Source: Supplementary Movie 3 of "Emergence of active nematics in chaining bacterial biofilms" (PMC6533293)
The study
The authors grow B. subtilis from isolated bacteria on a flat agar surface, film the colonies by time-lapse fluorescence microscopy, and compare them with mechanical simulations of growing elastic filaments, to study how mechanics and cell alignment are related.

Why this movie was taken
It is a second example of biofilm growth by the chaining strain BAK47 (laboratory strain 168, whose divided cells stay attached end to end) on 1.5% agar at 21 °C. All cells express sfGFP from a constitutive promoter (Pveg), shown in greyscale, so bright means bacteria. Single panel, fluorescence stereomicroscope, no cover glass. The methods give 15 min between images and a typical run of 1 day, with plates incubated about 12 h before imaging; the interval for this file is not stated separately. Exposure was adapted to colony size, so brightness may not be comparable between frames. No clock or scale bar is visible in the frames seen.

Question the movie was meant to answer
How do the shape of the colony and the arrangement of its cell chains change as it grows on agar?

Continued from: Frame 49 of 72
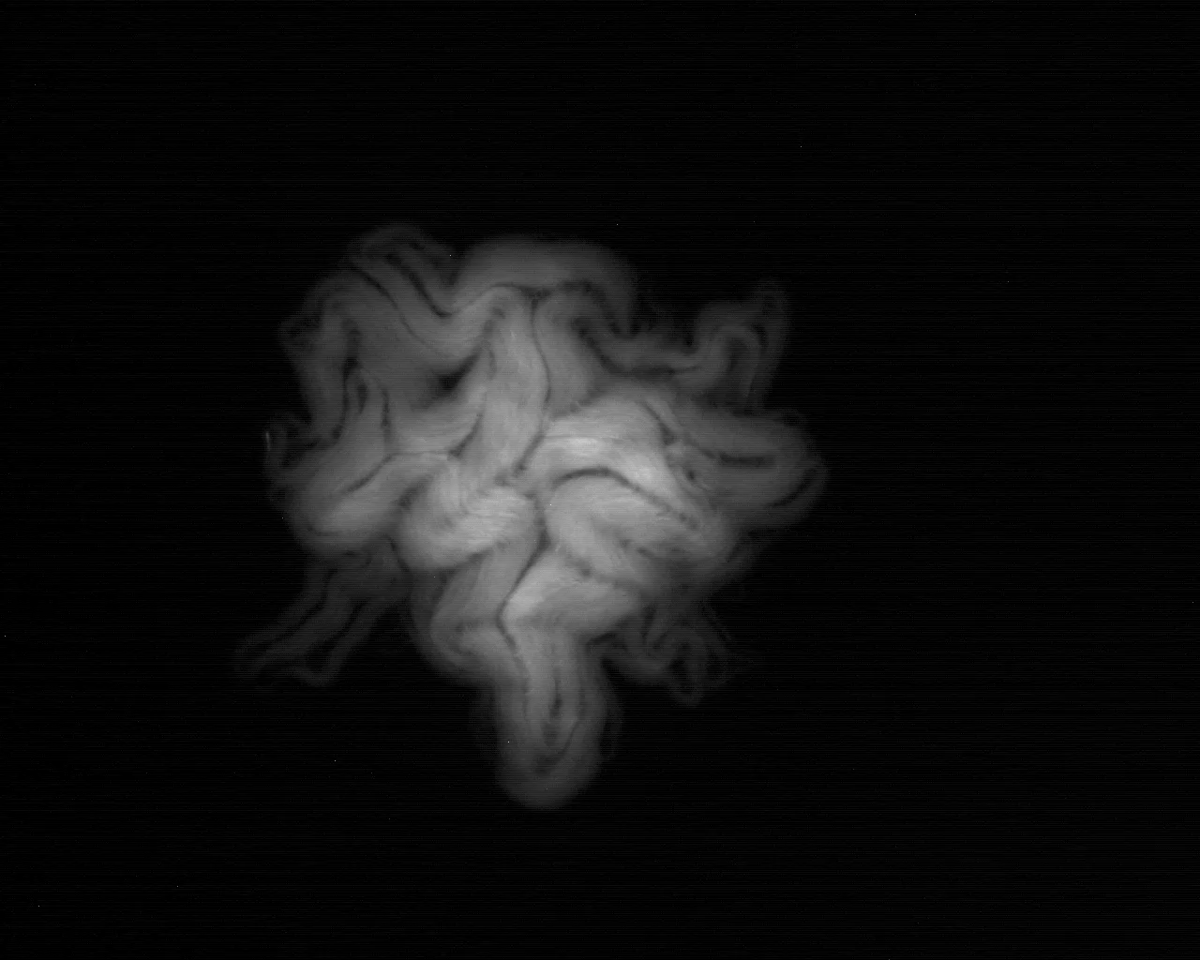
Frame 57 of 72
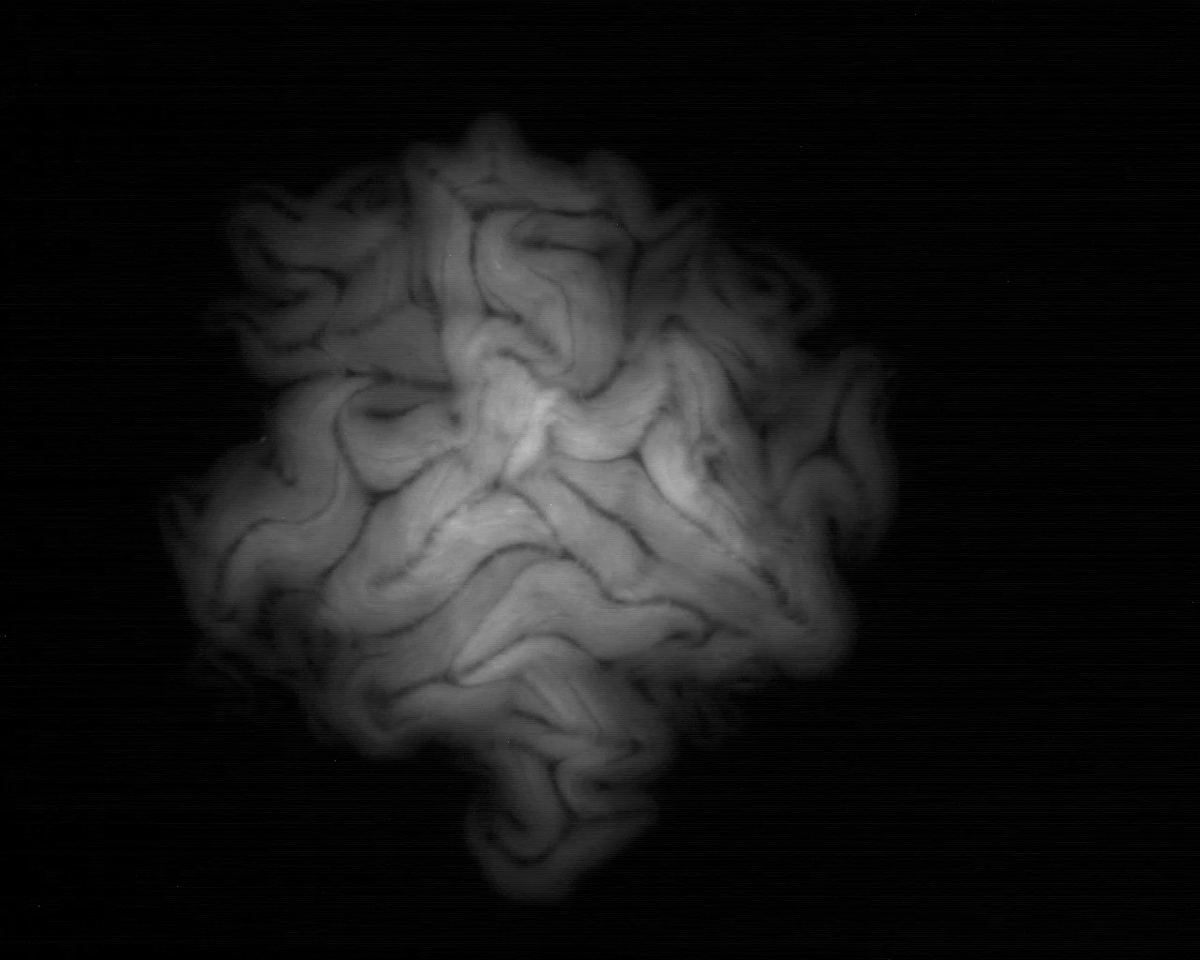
The colony is filling itself out: interior growth enlarges its area by about 70%, while drag at the margin makes its outgrowths buckle until the interior catches up. The rounded tongue shows this best. It kinks early, then folds into an S-shaped meander, and its tip keeps moving outward at about three-quarters of its previous speed. I suggested that thick bundles resist buckling; this one buckles too, but into broader folds than single loops make.

The two-limbed flank finger crumples with little advance, and the spreading margin between it and the tongue largely overruns it, closing the clefts and leaving a rounder outline. A smooth marginal arch also breaks into small lobes.

Inside, the tight zigzag partly opens as bundles on the tongue's side of the core lengthen sideways into nested waves, so neighbouring bundles share a direction over a wider area. Compression probably concentrates where bundles converge: a doubled-back bundle presses into the core, and a bright ridge sharpens beside it, suggesting chains squeezed upward or stacked.

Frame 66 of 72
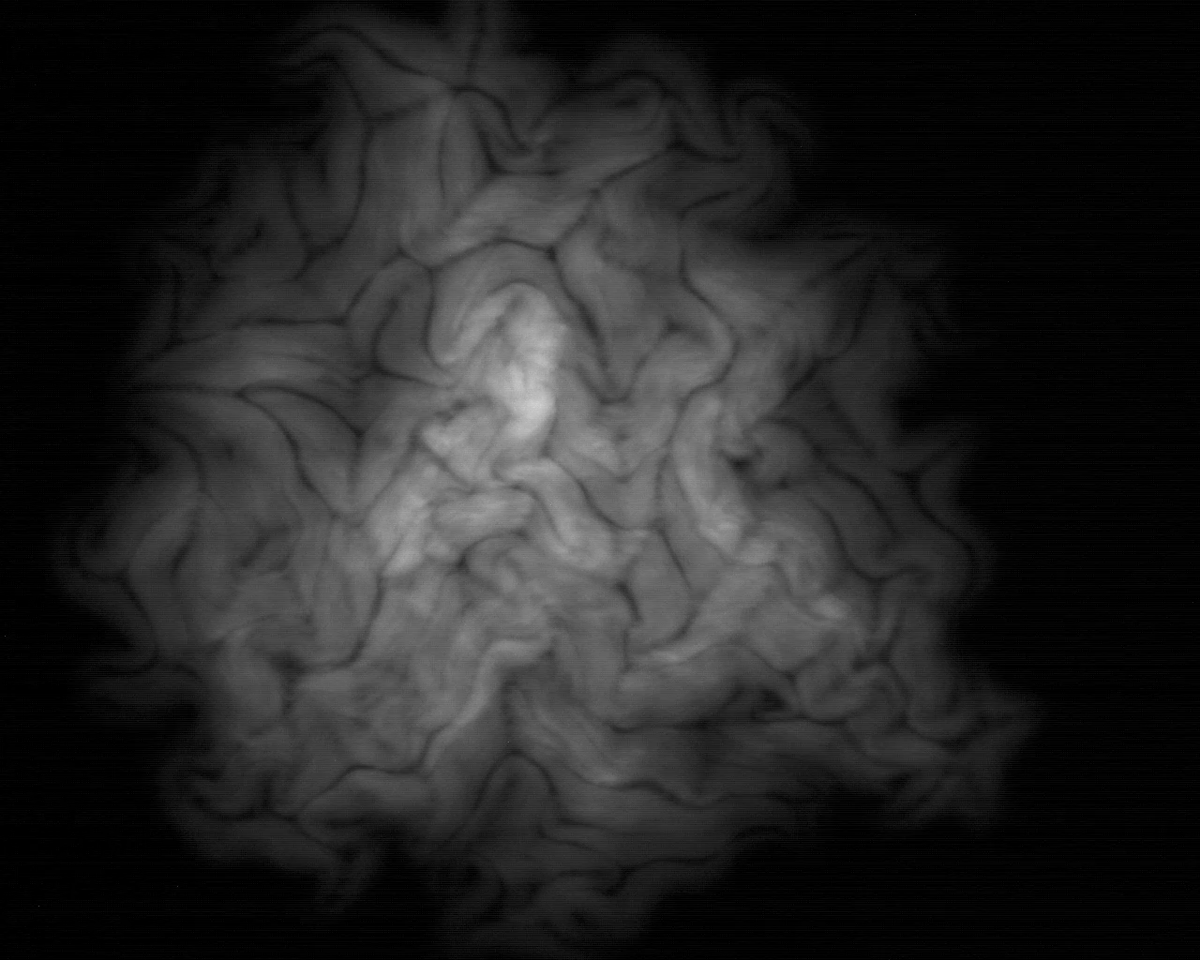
The colony's interior is now buckling on a finer scale while the margin keeps spreading. Growing bundles hemmed in by neighbours cannot make broad bends, so compression probably drives them into shorter folds or out of the plane. The broad nested waves between the core and the tongue stay smooth at first, then crumple into short, irregular folds. The wide shared alignment I described there was temporary, though chains remain parallel within small patches. Several long seams fade as this happens, perhaps because chains spill over the grooves and form an upper layer.

The bright core ridge grows into a thick arch that outshines its neighbours more strongly, supporting continued stacking where bundles converge.

The colony's visible area grows by about 70%, and its margin reaches the edge of the field. Bundles beside the tongue widen around it and fill its flanking clefts, absorbing it into the outline, while a rounded flank lobe lengthens into a pointed, many-folded projection. Outgrowths thus keep forming as older ones are overtaken.

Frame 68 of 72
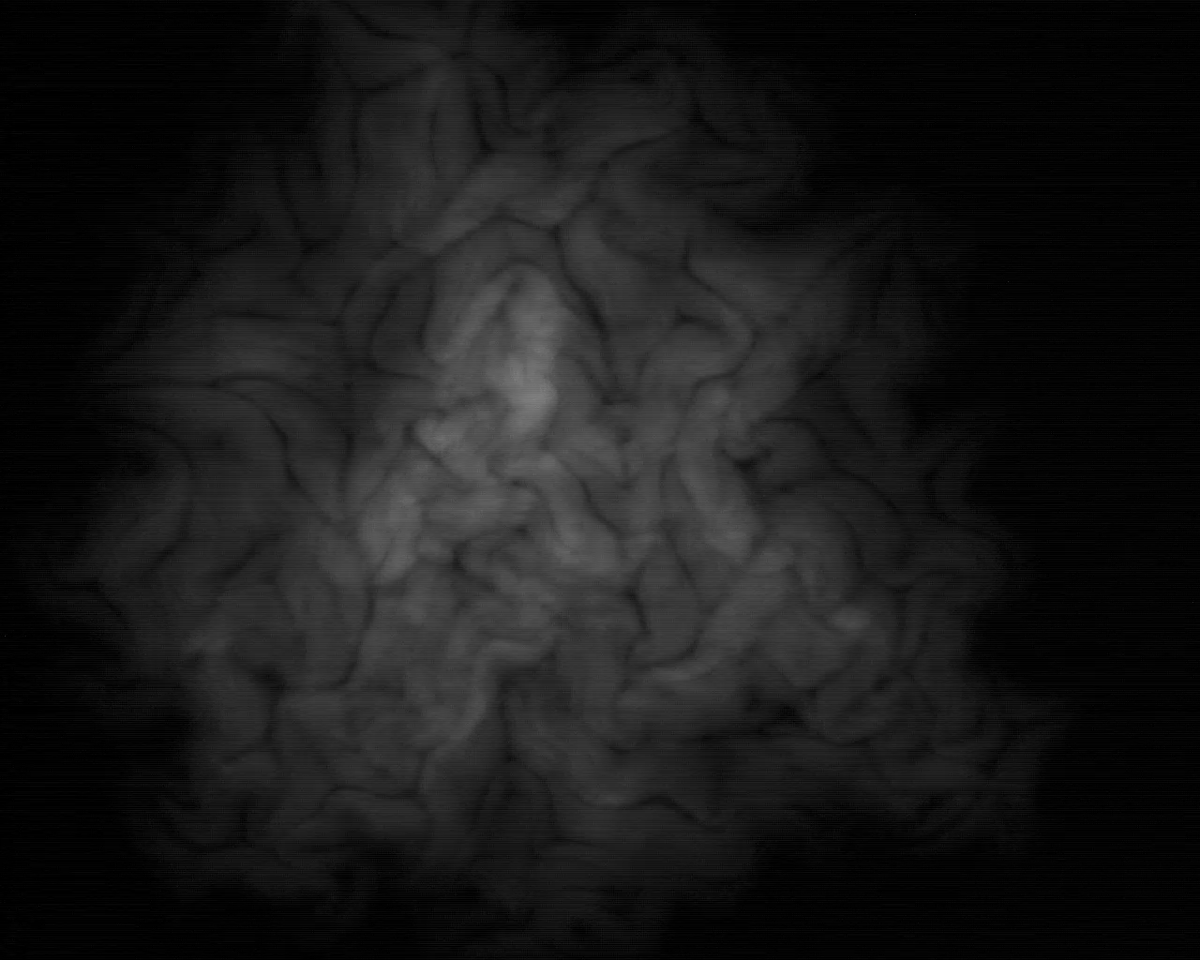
Growth is now stretching the existing fold pattern outward more than it is reorganising it. Bundles near the core barely move, while those farther out travel progressively farther and the flank margins advance most, including the pointed, many-folded projection. That gradient is what I would expect if cells throughout the colony elongate and each region carries the ones outside it. Proliferation confined to the rim would instead leave the inner bundles in place. The linear gain is small, roughly 5–8%, so major folds keep their identities, although a few bundles midway to one flank swell and bend a little more.

The thick core arch still outshines its neighbours, so its stacked or tightly packed chains probably remain in place. The abrupt, colony-wide dimming after a nearly steady first step is more likely an exposure change than loss of sfGFP or cells, and it means fainter seams and marginal loops cannot be judged as closed or lost.

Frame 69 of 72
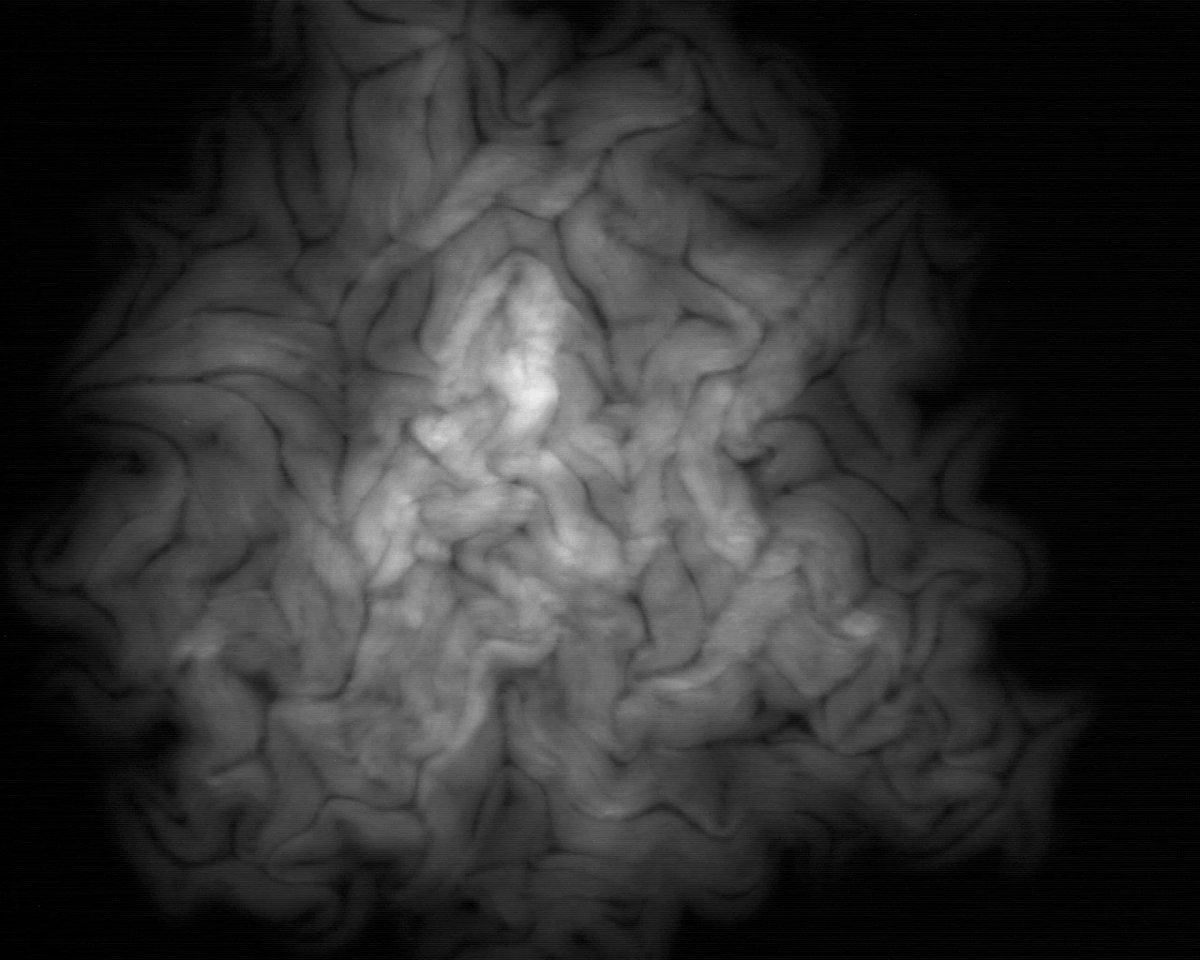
The colony keeps expanding by small outward displacements, with no new major folds. Bundles around the core arch almost hold their positions, while seams nearer the flanks and the bright fold on one side shift slightly outward. This weakly repeats the gradient expected if cells throughout the interior elongate and carry the outer bundles with them. The gain is only a few percent at most, too little to force another round of buckling.

The whole colony brightens again while its fold pattern stays the same, supporting an exposure change as the cause of the earlier dimming; stable sfGFP would not be lost and restored everywhere in one interval. The seams and marginal hairpins that could not be judged before are still present. Chains therefore still reach the rim as doubled-back bundles, locally parallel but turning sharply between neighbours. The core arch remains brightest relative to its surroundings, so its probable stacking persists.

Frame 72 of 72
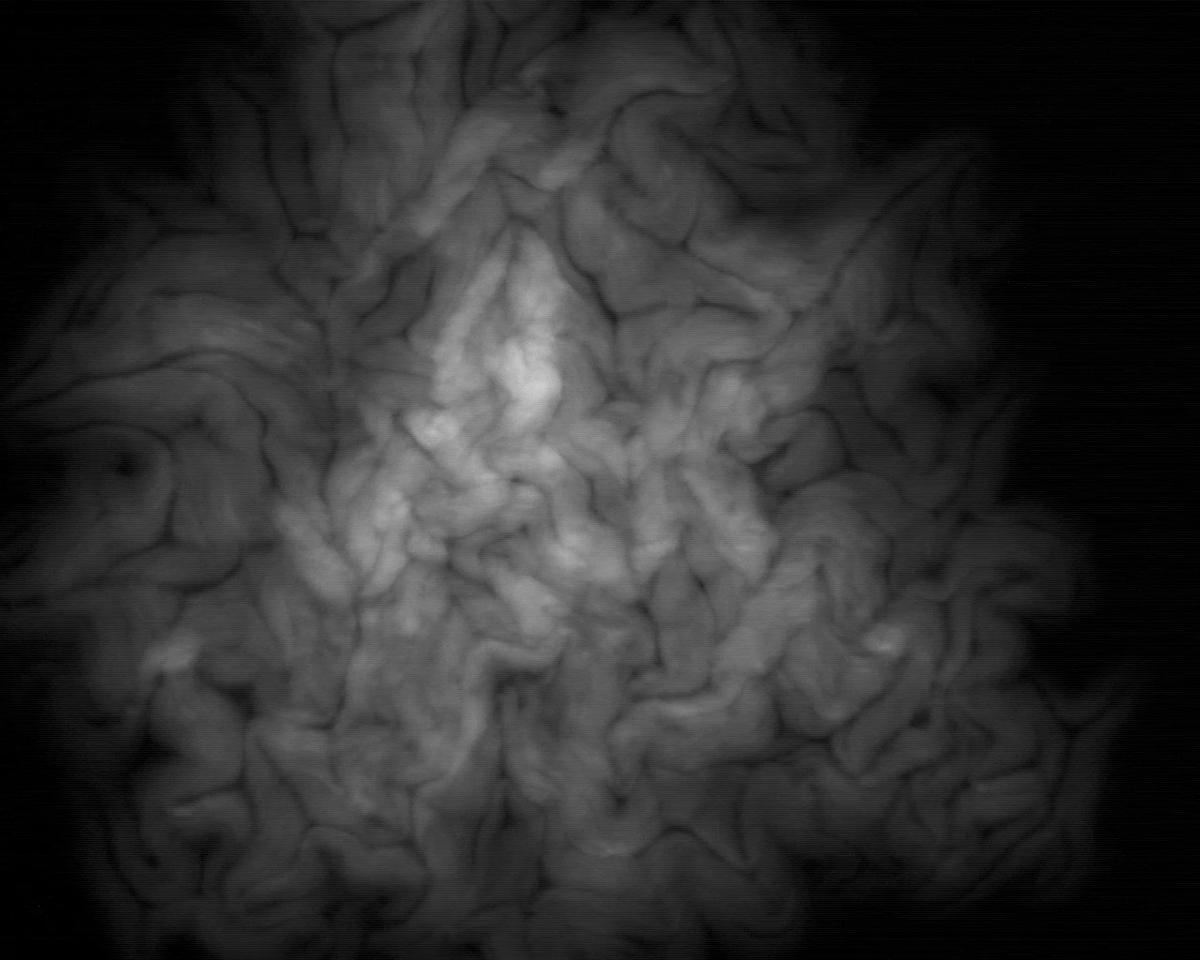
Growth is again doing two jobs at once: the colony spreads while bundles hemmed in near the centre keep refolding. Outer bundles travel farther than inner ones, and one flank's rim leaves the field. The outward motion rises faster than distance from the centre, and the core stretches in the plane only about half to two-thirds as fast as the outer colony. Inner cells may be elongating more slowly, or putting more of their growth into folds and stacking. My last two notes made this late phase sound mostly like stretching. In the core, the smooth oval bundle below the bright arch becomes kinked and uneven, and the arch sharpens further to a point along the groove between its limbs, probably because surrounding growth still compresses them.

Nearer the rim, a bundle curls more tightly into a hook, and on one flank another curls around a notch and closes it into a dark pocket, probably trapped agar with few cells. The seams soften in places, from overlapping chains or from a thicker colony leaving focus. The movie ends with chains aligned only in local patches, inside a rounder but still lobed colony whose brightest core is probably multilayered.

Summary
BAK47 cells divide but stay joined, so growth throughout the colony lengthens flexible chains faster than they can slide over the agar. Compression probably buckles them, first singly and later as bundles. Times assume 15 min per frame, which is not stated for this file. At the start, the colony was already a mat of hairpins with three outlying strands. By frame 13 (about 3 h), folds were folding again and filling gaps. By frame 16 (about 4 h), when clipping ended, a bright central patch already suggested stacking, and by frame 31 (7.5 h) the dense region had moved into a swirl. Around frame 40 (10 h), the core unwound and lobes extended. From frames 49 to 57 (12–14 h), the core folds shifted again while the margin buckled and overran its own outgrowths. By frame 66 (16 h), broad waves had crumpled into finer folds around a bright arch. Late displacements increased outward, consistent with growth throughout the interior, but the core stretched least. At frame 72 (about 18 h), the colony exceeded the field and its core was still refolding.

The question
The movie answers this partly. Shape is clear at the colony scale: a small, looped mat with projecting strands (frame 1) fills in (frame 13), becomes strongly lobed (frame 40), then becomes a larger, rounder but still lobed colony (frames 66 and 72). Arrangement is clear at the bundle scale: chains stay locally parallel while direction changes sharply across folds and seams, and wider alignment, as in the waves of frame 57, is temporary. Repeated buckling is the likely link. Other movies of the study support it: Movie 1 shows a single chain buckling near its middle while its two tails stay straight, and non-chaining cells (Movie 5) make pointed fronds and a bright, probably layered centre but no meandering bundles. That comparison is at higher magnification and a smaller size, so it is not a matched control. In this movie, single cells are unresolved in the dense colony, height and stress are unmeasured, and the initial straight-chain stage is missing.

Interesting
First, thin bundles separated by open gaps give way to much broader ones bounded by sharp dark seams, some meeting at three-way junctions (frame 66). A close view of a growing edge (Movie 4) shows dark gaps between folds with few chains, so these seams may likewise be cell-poor grooves, perhaps paths for fluid. I am confident of the pattern, but not of its structure deep in the colony or its function. Confocal height maps and a tracer dye would test this.

Second, colony area doubles in about 4.5 h early (frames 4–22), 3.4 h in frames 22–40 and 2.6 h in frames 40–57, so the margin speeds up. In E. coli colonies on hard agar, by contrast, the radius grows at a constant speed after the second layer forms, limited by mechanics rather than nutrients [PMC6411370]. Here nutrients may not yet confine growth to the rim, or early folding and stacking may have stored length that later spread. Confidence is moderate, because exposure affects the visible margin. Constant-exposure imaging with volume measurements and sparsely labelled cells would separate these.

Third, the outlying strands advance while initially nearly straight. Then the longest kinks into hooks, and a second folds at one place into a stack of loops while its outer stretch stays straight (frames 16–31). This suggests a buckling length set by stiffness and drag, with new length feeding existing kinks. Confidence is moderate. Agar concentration could be varied while tracking strand length, and laser cutting would test for compression.

